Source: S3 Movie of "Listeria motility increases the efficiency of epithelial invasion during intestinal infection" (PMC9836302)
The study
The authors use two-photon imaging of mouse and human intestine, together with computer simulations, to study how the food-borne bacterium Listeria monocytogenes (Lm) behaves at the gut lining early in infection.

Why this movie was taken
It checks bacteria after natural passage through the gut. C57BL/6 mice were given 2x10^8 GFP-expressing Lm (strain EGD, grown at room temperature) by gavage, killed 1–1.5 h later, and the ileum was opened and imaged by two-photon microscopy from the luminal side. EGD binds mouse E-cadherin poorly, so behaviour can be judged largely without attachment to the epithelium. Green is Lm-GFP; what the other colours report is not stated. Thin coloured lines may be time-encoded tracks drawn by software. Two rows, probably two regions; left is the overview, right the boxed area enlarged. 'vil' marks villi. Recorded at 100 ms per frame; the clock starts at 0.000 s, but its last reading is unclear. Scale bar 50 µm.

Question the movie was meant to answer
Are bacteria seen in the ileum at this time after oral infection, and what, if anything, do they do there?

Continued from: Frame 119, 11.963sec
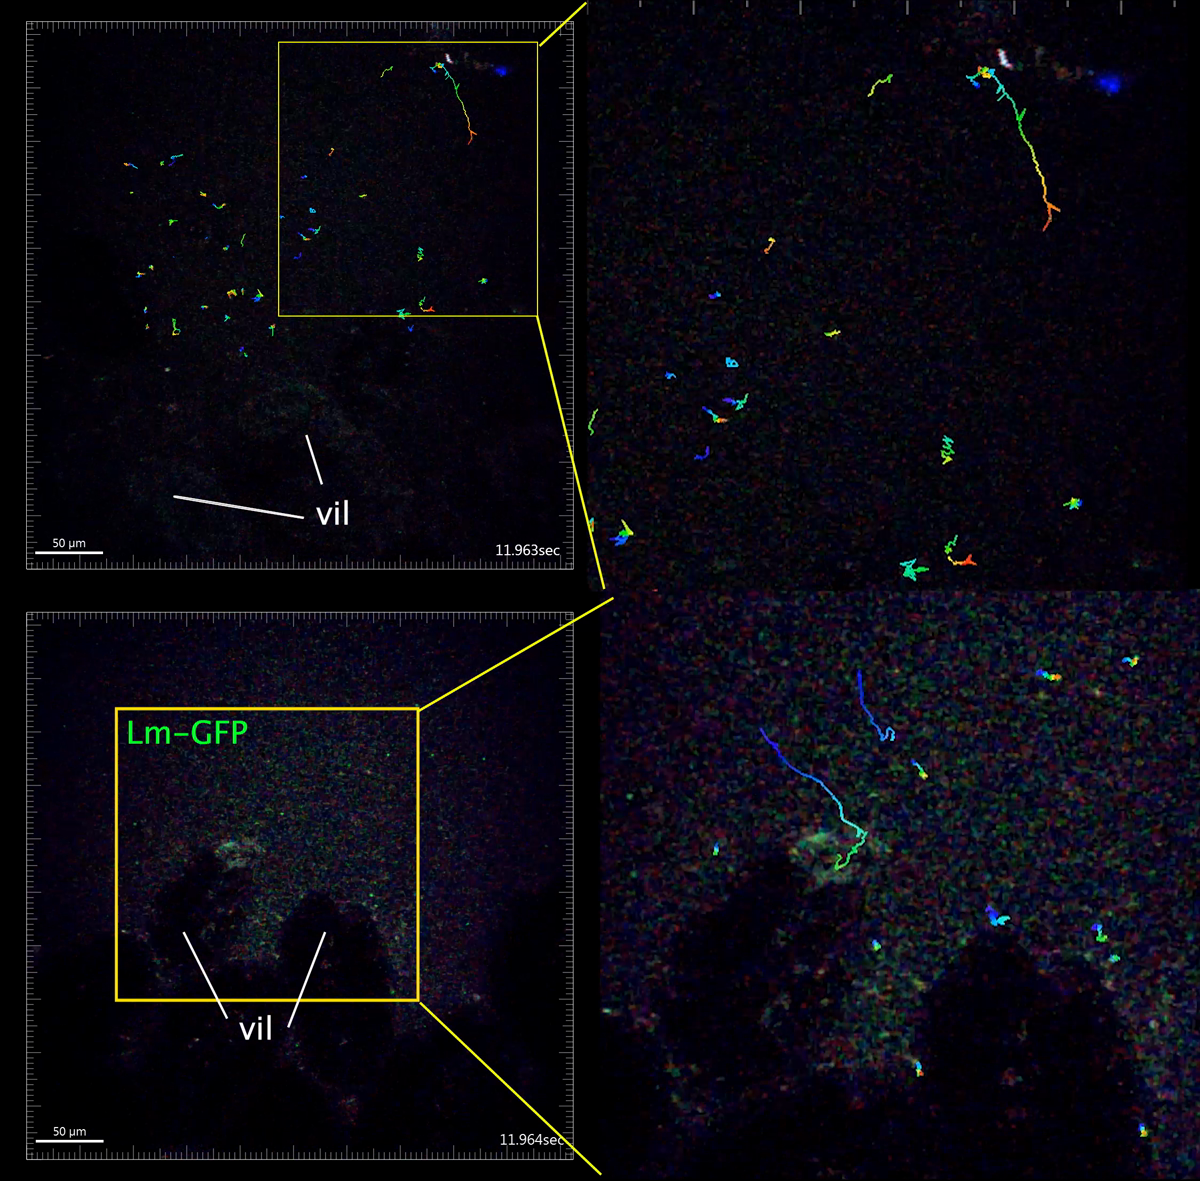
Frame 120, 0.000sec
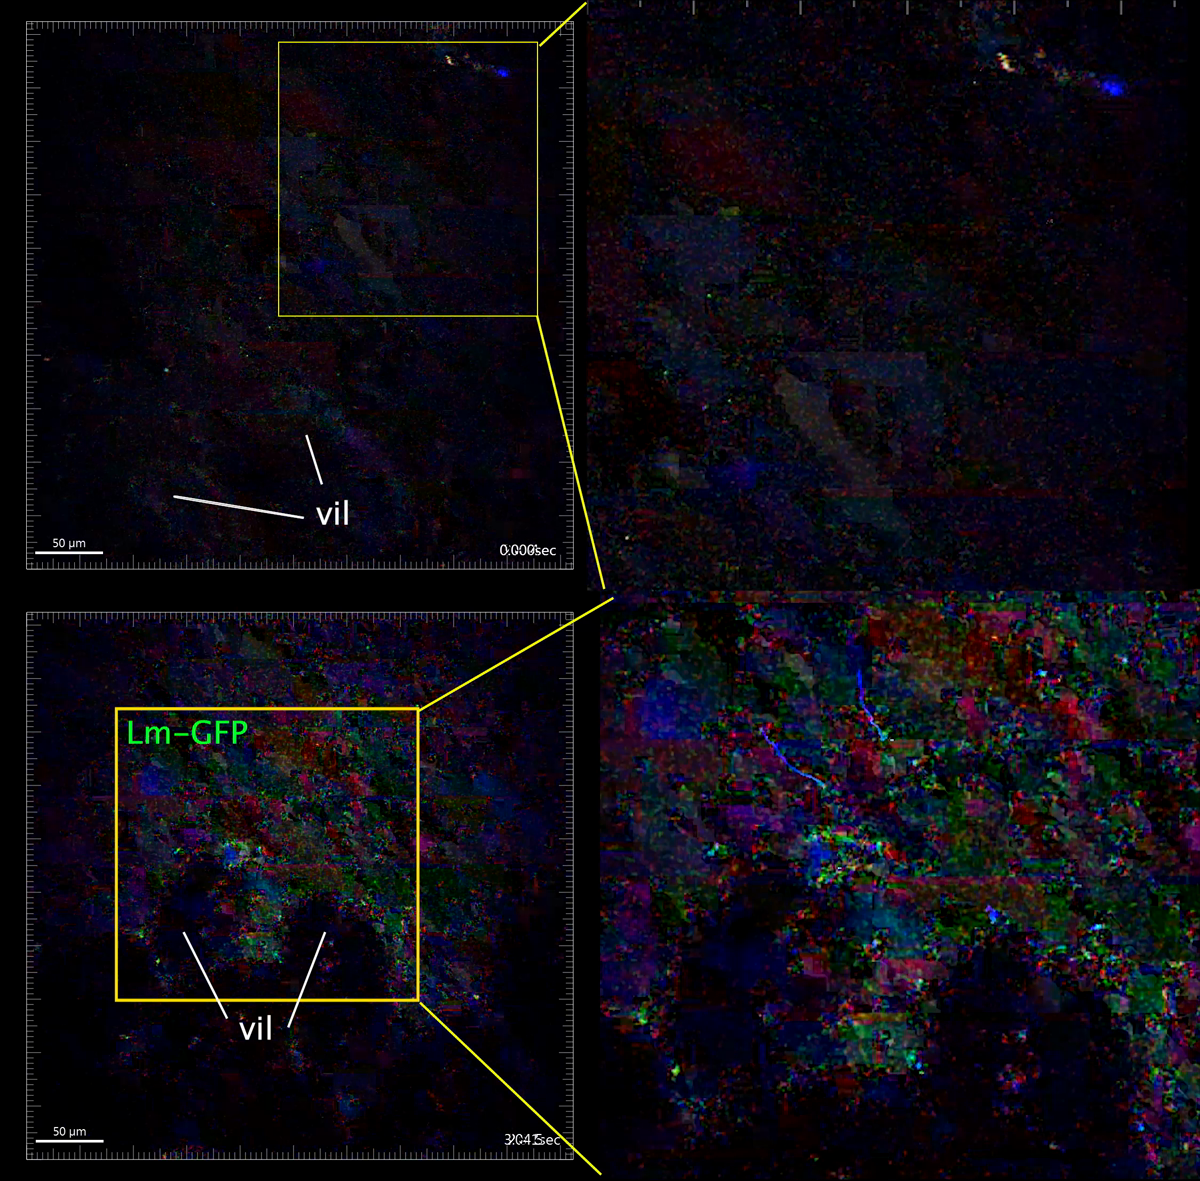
The *Listeria* have not retreated or lost ground. This last frame follows 11.96 s but mixes moments again: its clock digits overlap near 0.000 s in one region and near 3 s in the other, compression blocks cover the lumen, and both second-region swimmers appear partway along their tracks. It therefore says nothing new about speed, bacterial number or GFP signal.

Comparing the start with 12 s does help. The villi of the second region and the bright luminal material in the first shift by no more than about a micrometre, while one bacterium travelled nearly 60 µm from beside that material, so tissue drift cannot explain its path. The apparently stationary cells in the open lumen of the second region are not quite still: several have crept 3–6 µm in roughly the same direction, about 0.3–0.6 µm/s, while those in the cleft and beside the right villus moved less. Slow movement of fluid or mucus could carry them. That creep runs broadly with the two swimmers' early heading but is more than twenty times slower, so it does not account for their runs. Overall, a few bacteria probably swim, most stay local or creep, and docking remains unshown.

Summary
Swallowed *Listeria* that pass the stomach enter luminal fluid and mucus over the villi. There they can swim with flagella, drift or be held. GFP spots, probably single bacteria, are sparse in the lumen, between villi and near villus surfaces from 0 s.

In the second region, two swim from about 0.7–1.1 s at roughly 12 µm/s along smooth paths. One turns sharply near 3.2 s and is lost by about 3.6–3.8 s. The other's path reaches a bright villus-tip patch by 4.26 s, lingers, bends inward by 5.98 s and stops changing after about 6.3 s, but no separate spot is visible inside the patch.

In the first region, a path that begins beside bright luminal material at about 3.3 s moves away from it after about 4.3 s at 7–8 µm/s, stops advancing near 11.4 s and ends about 58 µm from its start. Most other bacteria shuffle within a few micrometres while the villi shift by about a micrometre or less. Several cells in the second region's lumen creep 3–6 µm in a common direction over 12 s. The second and last frames mix several moments and show no event.

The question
The movie answers partly. Bacteria are very probably present: GFP spots at 0 s match later tracks at 1.4 and 5.98 s, though GFP-negative controls would exclude autofluorescence and noise. A few appear to swim. The second-region paths growing through 2.9 s, with a GFP spot leading each, show it best; the first-region path between 4.5 and 11.4 s supports it less firmly, because its leading dot cannot be told from the software's drawing. Diverging headings and neighbours creeping over twenty times more slowly argue against shared flow, although local eddies remain possible. Most bacteria move little, whether held, non-swimming or carried slowly. The frames do not show docking or invasion. Two fields cannot give bacterial numbers or the motile fraction, and paths that stay drawn (9.0 s) do not show retention.

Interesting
1. Swimmers and nearly stationary cells share the same lumen. This could reflect uneven flagella retention at 37 °C, where flagellar genes are repressed (PMC3150276), death or mucus trapping. The difference is fairly clear, its cause unknown. Image a viability reporter, labelled flagella and mucus together, with flagella-less and paralysed-flagella mutants.

2. The first-region swimmer is slower (7–8 versus about 12 µm/s) but holds its heading for several seconds. Thicker mucus, fewer working flagella or a course tilted out of the focal plane could explain this. The side branches on its path are retraced within a frame or two and are probably tracking errors, so they give no evidence of tumbling. Confidence is low, with three tracks in single planes. Track many cells in fast 3D alongside inert beads reporting flow and viscosity.

3. One swimmer's path turns into the villus-tip patch. The patch might be mucus or shed cells that trap bacteria, and cell extrusion at villus tips can expose E-cadherin (PMC2869327), though EGD binds the mouse form poorly. Confidence is very low, because the path's last approach covers about 11 µm in 0.3 s, about three times the swimmer's earlier speed, so the tracker may have linked patch signal. Stain mucus, dying cells and exposed E-cadherin, and compare *inlA* mutants and mouse-adapted InlA strains over longer recordings.

